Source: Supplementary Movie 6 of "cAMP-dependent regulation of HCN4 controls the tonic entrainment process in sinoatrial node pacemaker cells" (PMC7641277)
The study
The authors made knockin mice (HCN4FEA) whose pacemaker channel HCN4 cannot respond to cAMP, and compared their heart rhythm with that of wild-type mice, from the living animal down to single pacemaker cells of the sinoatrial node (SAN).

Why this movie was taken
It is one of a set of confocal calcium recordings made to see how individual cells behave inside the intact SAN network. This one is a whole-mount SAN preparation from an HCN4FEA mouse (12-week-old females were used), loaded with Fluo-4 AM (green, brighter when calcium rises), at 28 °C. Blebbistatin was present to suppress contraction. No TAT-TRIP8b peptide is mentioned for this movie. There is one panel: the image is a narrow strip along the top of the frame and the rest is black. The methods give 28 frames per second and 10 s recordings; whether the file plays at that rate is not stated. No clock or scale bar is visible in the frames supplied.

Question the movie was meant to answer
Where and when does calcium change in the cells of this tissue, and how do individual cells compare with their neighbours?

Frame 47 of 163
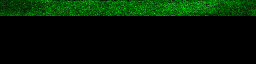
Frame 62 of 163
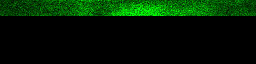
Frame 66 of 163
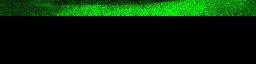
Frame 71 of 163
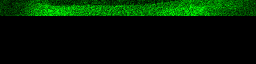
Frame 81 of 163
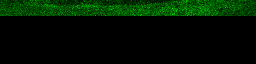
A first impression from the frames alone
Near end and centre settle into antiphase, each releasing calcium on alternate neighbour beats. Seen: from frame 47 the near end brightens around 47-53, 75-81, 102-107, 129-135 and again from 160, roughly every 27-30 frames. These fall about halfway between central releases near 33, 61, 90, 119 and 147. At 47 and 160 no central wave had reached it. At 102 and 129 a wave front arrived two to three frames before the tissue shift, and at 75 the near end jumped with the shift. The earlier notes treated wave arrival and the near end's own release as separate stories, but together they give one near-end rhythm in antiphase with the centre. Established: heart tissue can show alternans or 2:1 responses in which neighbouring regions are out of phase. Inference: this may be spatially discordant 2:1 calcium release within a small stretch of SAN. A wave would help keep the order, because its transit takes about one beat and it arrives when the near end is ready. The background does not predict this.

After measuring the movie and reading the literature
Two ends of strip release calcium alternately
In one strip of mouse pacemaker tissue the centre releases calcium on every second beat of its surroundings and the left end is active in between, but mostly because a calcium wave from the centre takes about one beat to arrive there.

What could not be tested comes first: there is no voltage, no membrane marker, no change of rate and no more than 163 frames. The cause is therefore inferred. The strip jumps every 14-15 frames, twelve times; I take each jump as a beat of the surrounding tissue.

The centre releases calcium after 6 of 6 odd-numbered jumps and 0 of 6 even ones. The left end is active after 6 of 6 even jumps and silent after 5 of 6 odd ones. Jump 1 counts against a fixed opposition: both sites released together.

The reported rhythm is thus present, but it is a mixture. Four of the six off-beat events are arrivals of a wave from the centre or its left secondary site (kymograph; onsets). Travel takes 11-18 frames, near one beat, so opposition follows largely from delay, and its phase drifts. Only two of six, near 48 and 160, have no wave crossing x16-48, and the second is cut off by the file end.

Motion was the main worry for these two. Both rises start at the lower edge during a jump. On-beat jumps, however, do not reproduce them: at x0-16, lower rows, they reach +31 and +23 against at most +7.5 in five controls, and the first lasts five frames. In the top rows they barely exceed controls, and beyond x25 they vanish. A small lower-left region, perhaps a neighbouring cell, is responsible.

A recovery rule orders the events. The left end was silent at jumps 13-17 frames after its last release and fired alone at 27 and 31 frames. A late wave would leave it unready for the next central beat. Two facts weaken this: a weaker release came with a wave only 13 frames after the first one, and the last wave died where tissue had rested for about 30 frames.

No other movie repeats the pattern in the same form. In Movie 4 two zones alternate and lean out of phase (r -0.40), but the zones were picked afterwards, and other choices range from -0.57 to +0.29. Movie 5 is 1:1. Wild-type Movie 1 is clean in a test shown to be sensitive; Movies 2 and 3 cannot tell.

The paper shows central waves and phase-shifted regions in Fig. 6d, not alternation, and calls such signals temporally unrelated to neighbours, which this centre does not fit. Out-of-phase regions are already described in paced atrial cells. What remains new is one example in unpaced pacemaker tissue.

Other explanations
1. Pure wave delay of about one beat, with no second rhythm (about 25%). For: 4 of 6 off-beat events; drifting phase. Against: wave-free releases at 48 and 160, and at 7.
2. A separate neighbouring cell at the lower left corner, with its own irregular release (about 35%, can be true together with the best explanation). For: wave-free releases confined to x below about 25 and lower rows; dimmer area; a stall of about 1.6 frames there in the 75 event. Against: the other waves cross without a stall. No membrane marker, so untested.
3. Tissue sliding in (about 7% as a full account). For: both wave-free rises start at the lower edge at a shift; frame 75-76 values are inflated by motion; no full registration was possible. Against: on-beat shifts do not reproduce them.
4. Electrical spatially discordant alternans (about 10%). Untested without voltage.

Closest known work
Nearest opened: PMC9855423, which states that atrial myocytes have subcellular regions alternating out of phase, a substrate for spontaneous Ca release (citing Kockskamper and Blatter 2002, not opened). Same: out-of-phase release zones, waves, release refractoriness. Left as new: one example in intact, unpaced SAN tissue, with wave transit near one beat.
PMC7641277 (source, opened): same movie, waves and phase-shifted ROIs; no 2:1 or alternation.
PMC9780451 (opened at passages): summarises SAN imaging with cells at different rates and rhythms or non-firing; no antiphase 2:1 found in those passages.
PMC4290493 (opened at passages): Ca variation in adjacent cells of intact mouse heart; only cites alternans.
PMC3836769 (opened at passages): no matching finding.
PMC3877395, PMC5071909: abstracts only; theory of discordant and refractory alternans.
Bychkov 2020 (PMC9665107) could not be read; overlap is not excluded.

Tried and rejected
Sliding tissue as sole cause. Duplicates and saturation. Frame 75 jump as a separate release: front times fit a wave with a stall of about 1.6 frames. Half-beat maps of Movies 1-3: sensitivity check with synthetic 2:1 shows the negative counts only for Movie 1. Displacement estimates unreliable in shift frames. Strict, all-or-none refractoriness: refuted by the weak wave release 13 frames after the first. Conversion to seconds dropped because file timing is uncertain.

